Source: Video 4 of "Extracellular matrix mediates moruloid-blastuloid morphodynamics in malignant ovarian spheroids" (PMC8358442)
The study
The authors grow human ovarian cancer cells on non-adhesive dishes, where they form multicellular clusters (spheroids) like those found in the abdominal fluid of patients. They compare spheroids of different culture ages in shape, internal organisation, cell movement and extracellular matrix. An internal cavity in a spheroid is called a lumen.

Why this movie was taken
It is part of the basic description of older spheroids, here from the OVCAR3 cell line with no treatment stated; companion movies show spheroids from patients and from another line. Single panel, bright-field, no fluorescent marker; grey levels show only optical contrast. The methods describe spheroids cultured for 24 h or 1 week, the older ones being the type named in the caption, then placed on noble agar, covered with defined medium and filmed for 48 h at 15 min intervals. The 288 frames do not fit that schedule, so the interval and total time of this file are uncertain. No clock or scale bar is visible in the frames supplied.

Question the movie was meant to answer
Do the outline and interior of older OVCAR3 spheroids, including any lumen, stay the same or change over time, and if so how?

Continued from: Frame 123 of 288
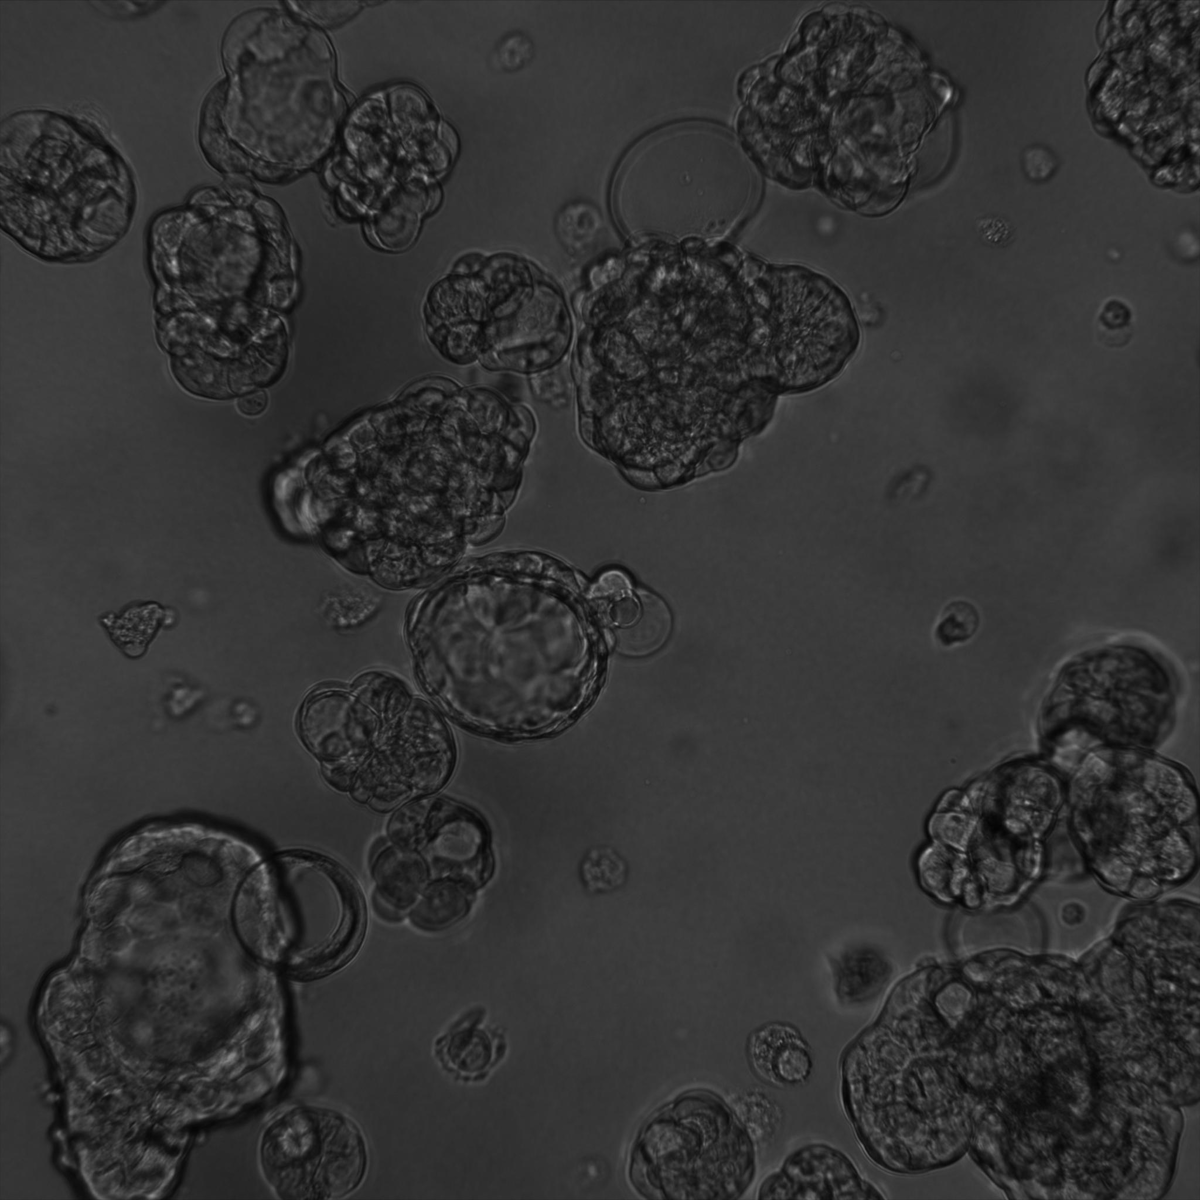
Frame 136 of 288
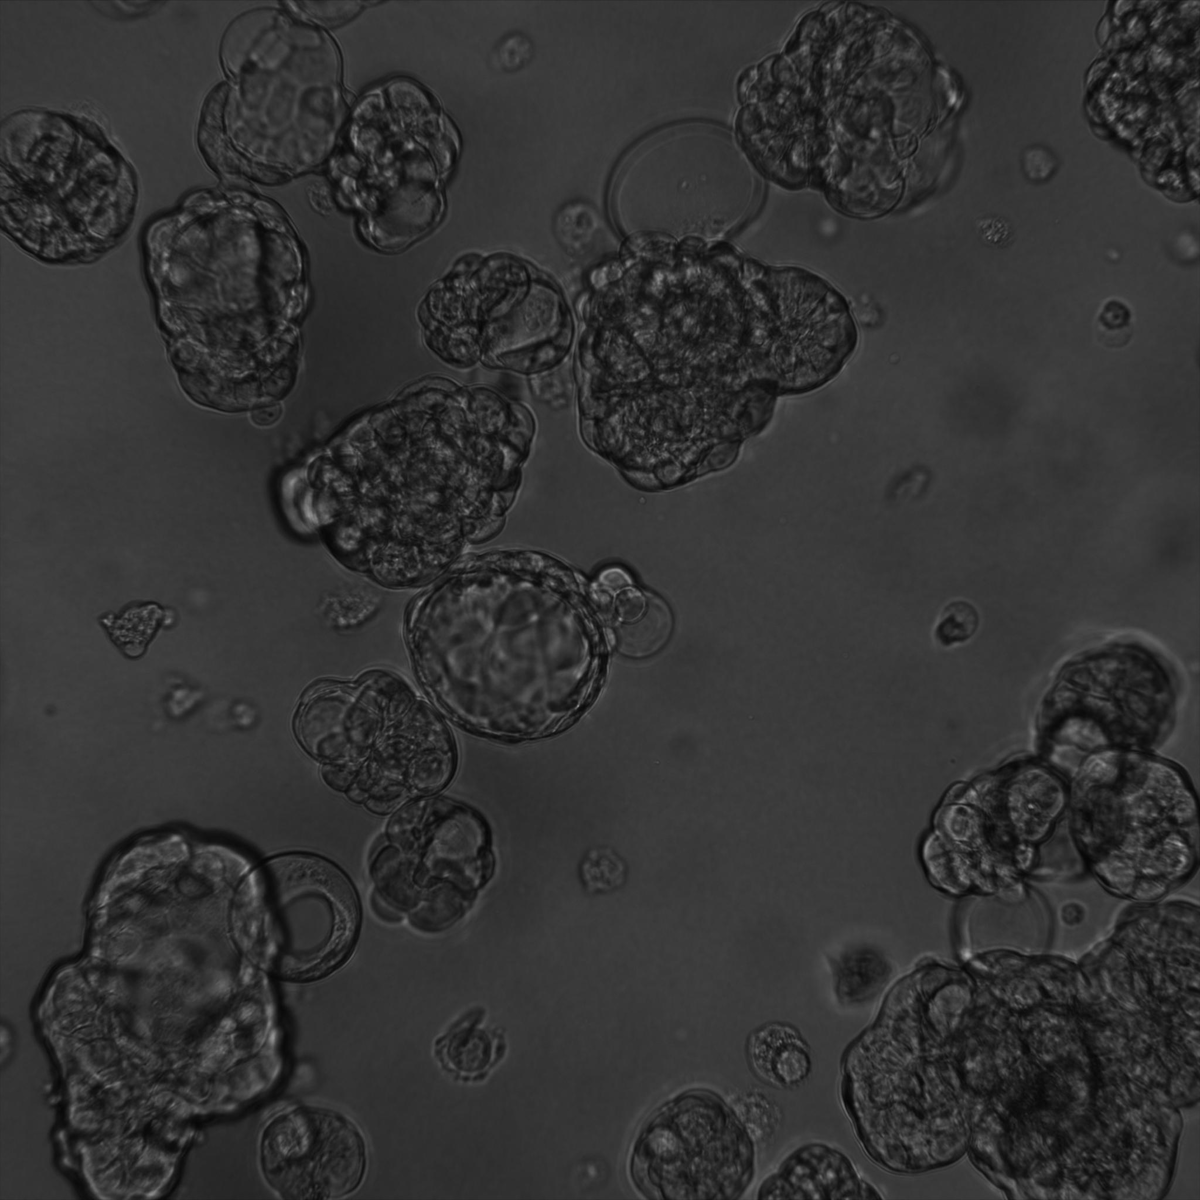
The large oval spheroid is refilling again after its two-bout collapse, so its wall has probably resealed well enough to hold secreted fluid. Over many samples it widens by nearly a tenth and lengthens less. Its waist opens out, and the cavity spreads from the upper half down the body as bulging cells flatten into the rim. The neighbour that collapsed earlier continues to recover, with a smooth, clear compartment enlarging in its lower part. Emptying therefore leaves these spheroids able to refill.

The large lower cluster goes the other way, losing about a twentieth of its outline area over the second half of the interval. Its upper wall thickens and folds, with an inward recoil in the last samples that suggests partial fluid loss. On its flank, the thin-walled sphere nearly keeps its outline while the crescent progressively thickens around a shrinking clear space. Fine granules now visible in the crescent suggest cytoplasm, favouring a shrinking vacuole in a swollen cell over fluid moving between nested lumens, though bright-field cannot settle this.

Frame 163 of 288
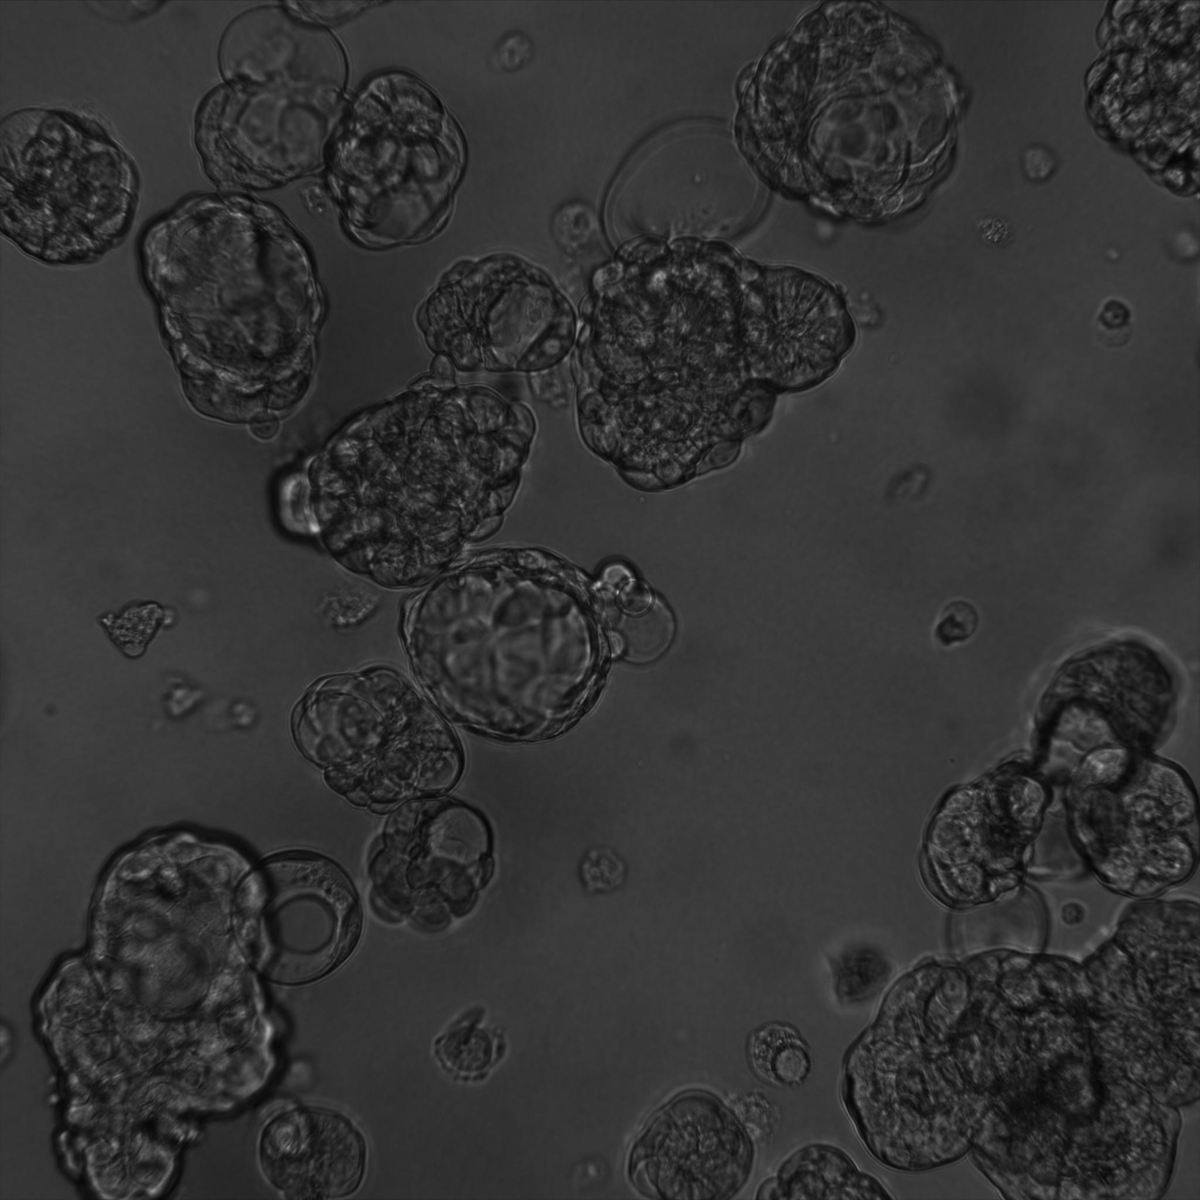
Filling again outpaces emptying, and the large oval spheroid adds another, smaller cycle. It fills at first, slips back partway through as cells bulge along its flank, losing about a tenth of its area between neighbouring samples, then expands gradually. It finishes about a twentieth longer and wider than at the start, its waist reduced and its cavity reaching further down the body. A brief leak that resealed before full collapse would explain this, though the opening is not visible.

The collapsed neighbour keeps recovering: its bulging cells flatten into a smoother rim as clear spaces occupy more of its interior. In the big upper cluster, the groove between lobes disappears and a rounded outline surrounds a cell-bordered clearing. Lumen pressure or junctional tension could smooth the groove; rotation could contribute.

The crescent within the lower thin-walled sphere no longer thickens, and its clear space is now round and no smaller, so the earlier trend toward a shrinking vacuole has not continued. The central spheroid stays stable.

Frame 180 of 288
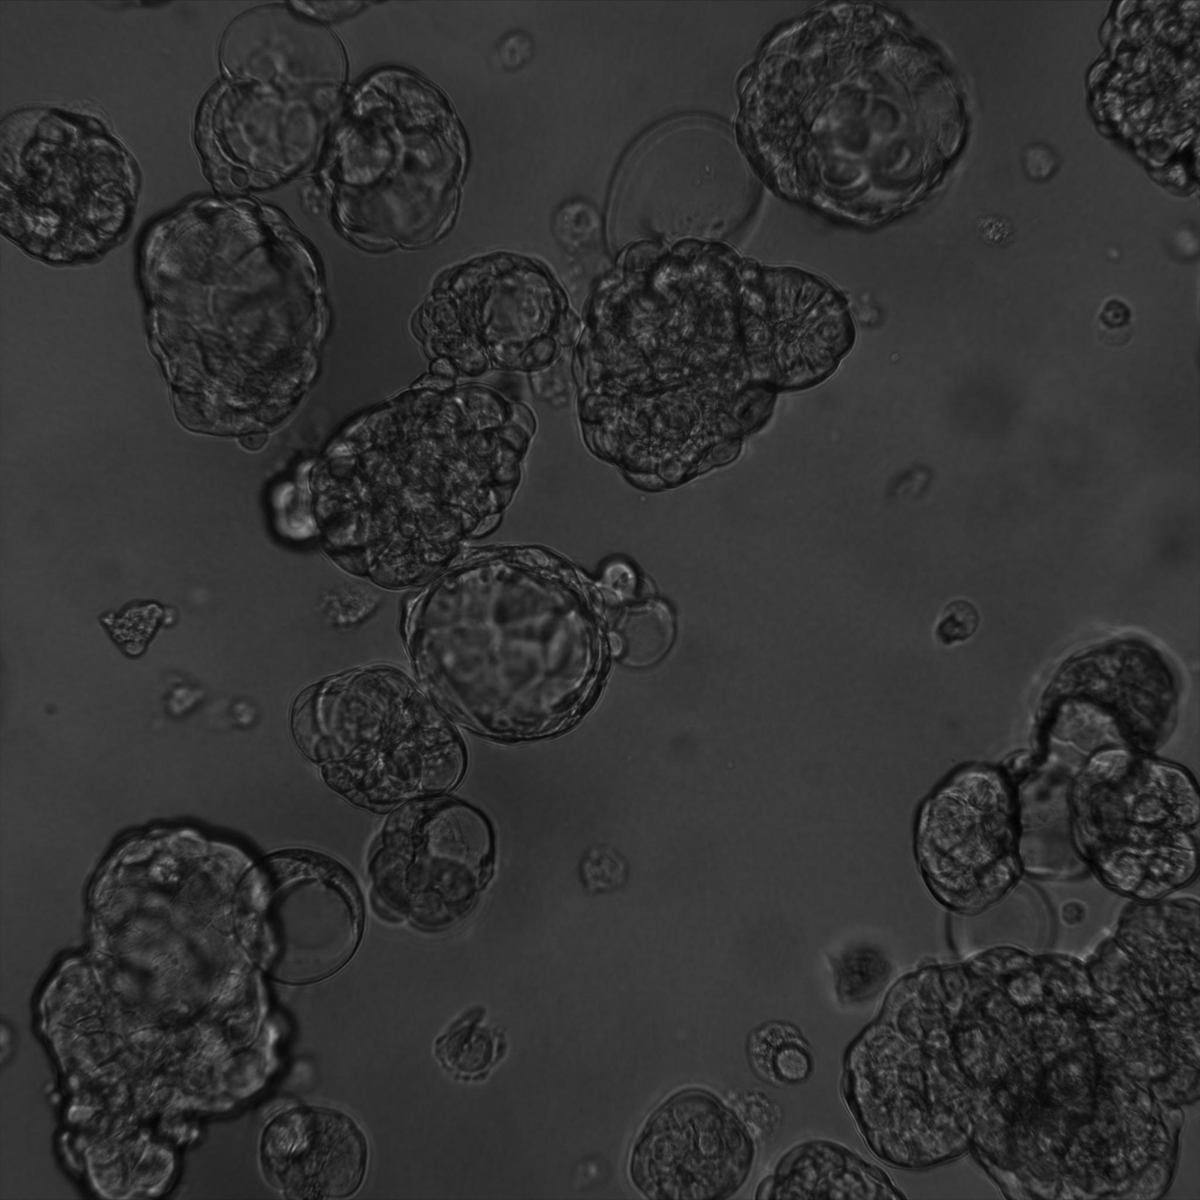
Filling continues on separate schedules, and the large oval spheroid is in a sustained filling phase. It lengthens by only a few percent but widens by nearly a tenth; its lower lobe opens into the main cavity, the waist nearly disappears and the cells there flatten into the rim. This fits slow secretion into a resealed lumen. Its once-collapsed neighbour also gains clear space behind a smoother rim.

The small spheroid between the oval one and the triangular aggregate keeps a broad cavity throughout. Late on it pulls away from the aggregate, opening a narrow gap, and its cavity wall rounds up, but its outline does not shrink, so this looks like contact being released under wall tension more than a leak. The outermost chain spheroid, whose lumen had already closed, becomes a smooth compact body and draws back from its neighbour.

In the lower thin-walled sphere, the clear space enlarges and the crescent thins within an almost steady outline, reversing the earlier thickening. Fluid may pass between cytoplasm and a large vacuole, or between nested compartments, though rotation could contribute. The central spheroid's partitions shift within a stable wall.

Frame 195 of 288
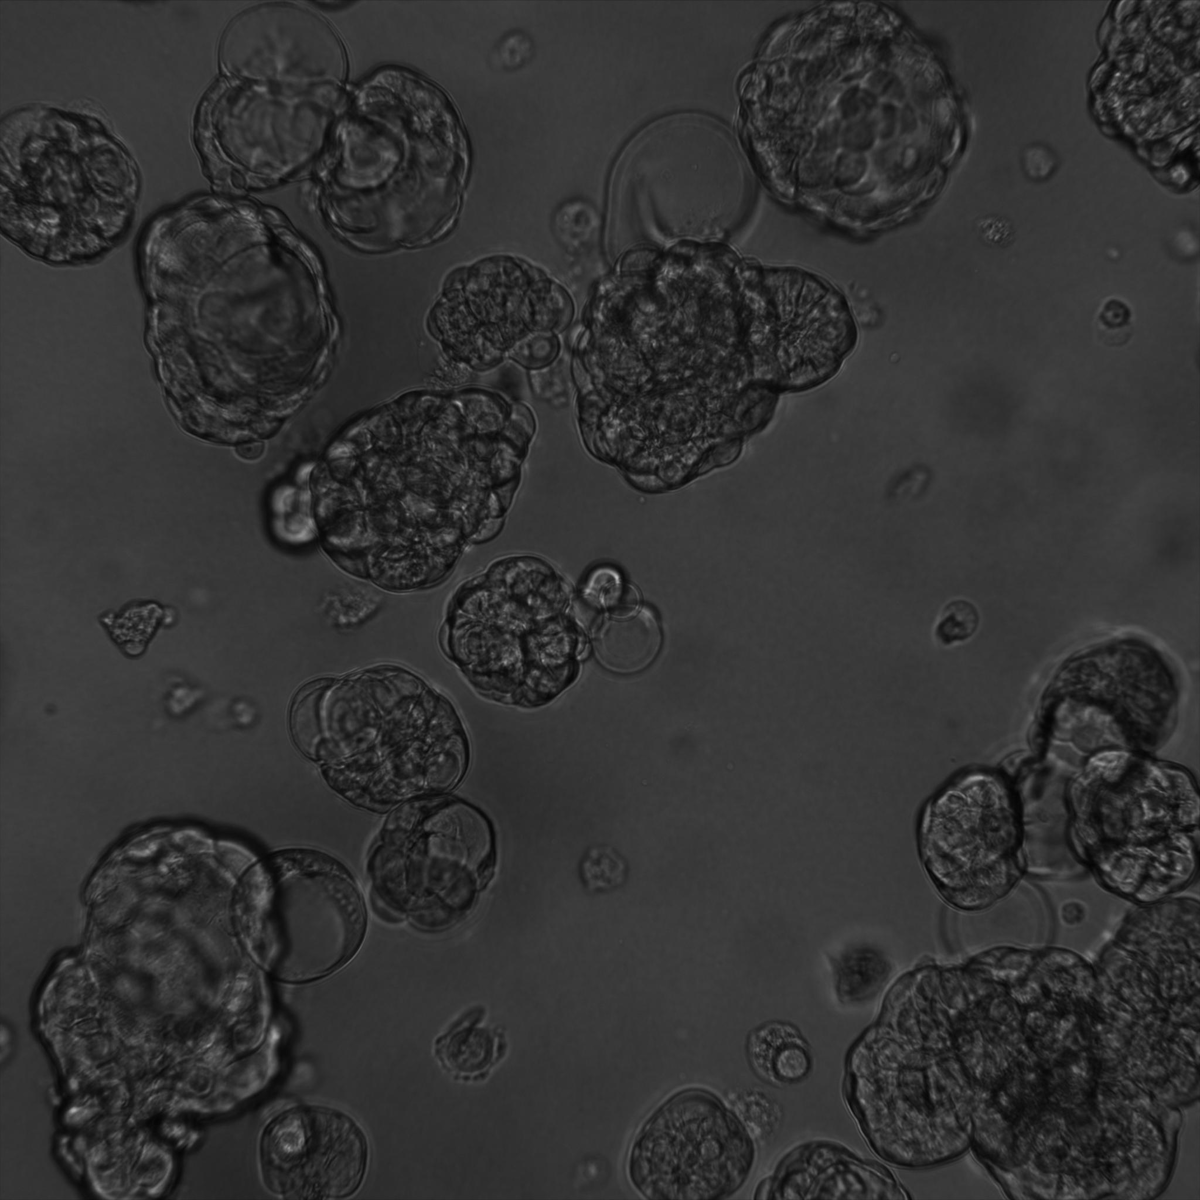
The central spheroid, the steadiest until now, suddenly empties, so its long stability reflected a pressurised lumen rather than a finished structure. It stays round and taut for about half the interval, then over two or three samples loses about a quarter of its diameter, more than half its volume if near spherical. In the first of these it is already smaller yet still hollow; by the next its thin rim has become a tight ball of bulging cells, which packs slightly further afterward. Fluid thus left over more than one sample. The wall probably breached and actomyosin and elastic tension drew the cells inward; the opening is not seen. It pulls away from both neighbours it had touched, so any adhesion there was weak, while its attached thin-walled sphere is carried along without emptying.

Just before, the small hollow spheroid between the oval one and the triangular aggregate also loses its round cavity and shrinks by about a twentieth. The large oval spheroid instead grows by about a twentieth, still filling behind its rim. These opposite outcomes again favour local leaks over a shared osmotic change.

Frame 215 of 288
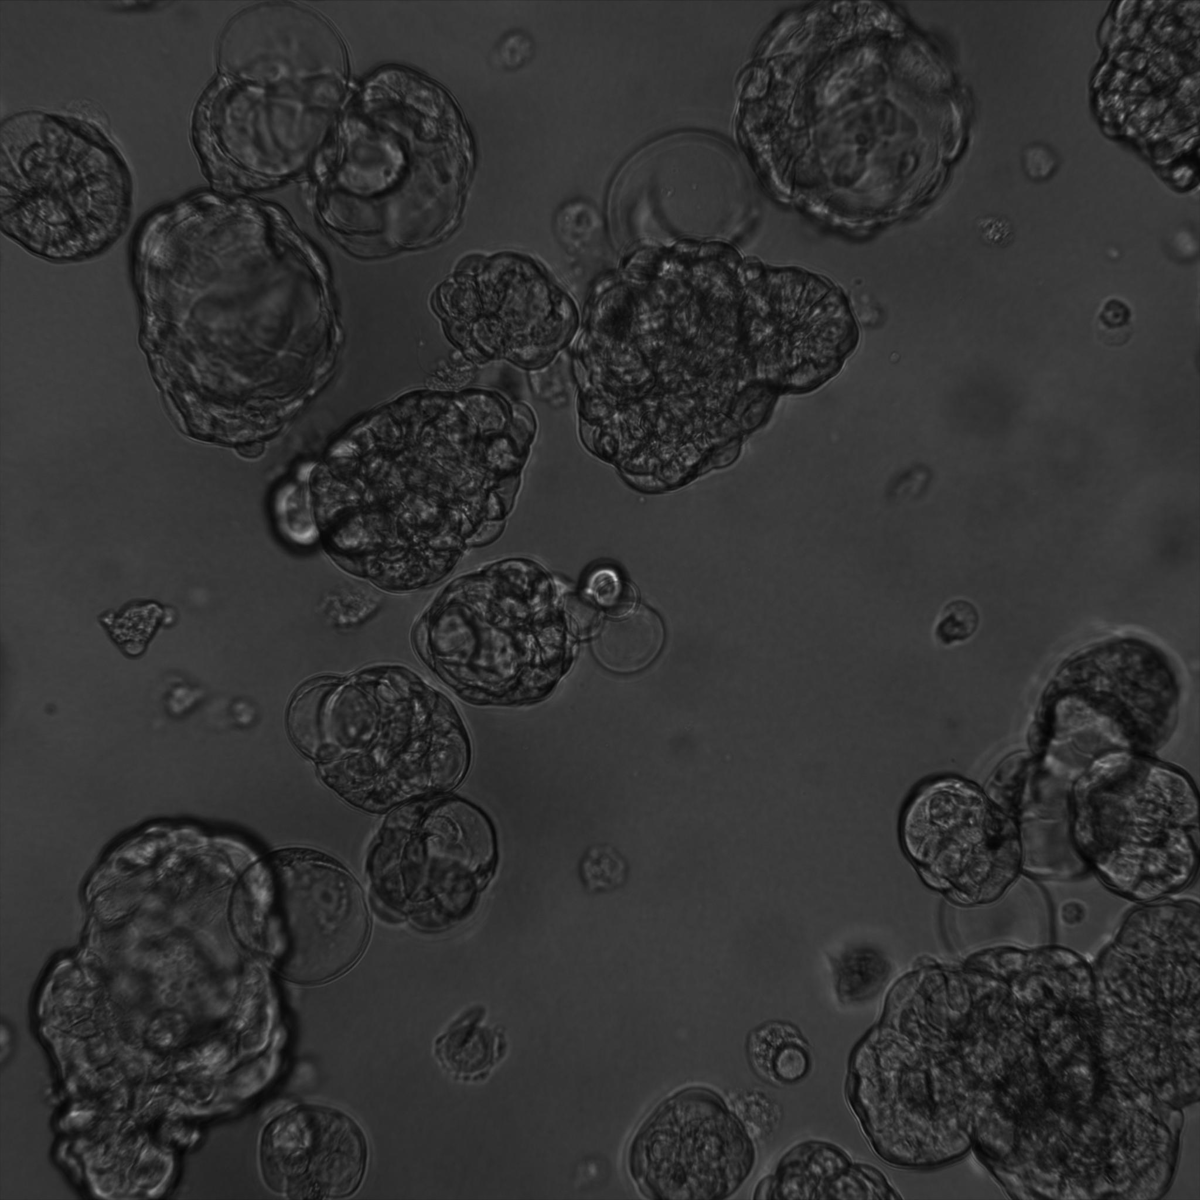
The central spheroid is already refilling, so its dramatic collapse left a wall able to seal and secrete again. It stays tightly packed for the first few samples. A rounded clear space then opens on the side away from its thin-walled sphere and enlarges until the spheroid is about a tenth wider, its bulging cells there flattening into a smoother rim. Fluid is probably gathering first in one pocket rather than a restored common lumen, though it could be a vacuole.

The outermost spheroid of the chain also rounds up and widens gradually, revealing separate clear compartments, while the large oval one continues to fill slowly. The left-edge spheroid instead loses its rounded compartments and contracts slightly late on, its cells now converging radially; rotation could contribute.

In the lower thin-walled sphere, the clear space gives way to granular material holding a rounded, nucleus-like body. That favours a cytoplasm-rich cell, swollen or stretched, over nested lumens. The larger sphere on the triangular aggregate shrinks slightly, so these spheres are not fixed in size.

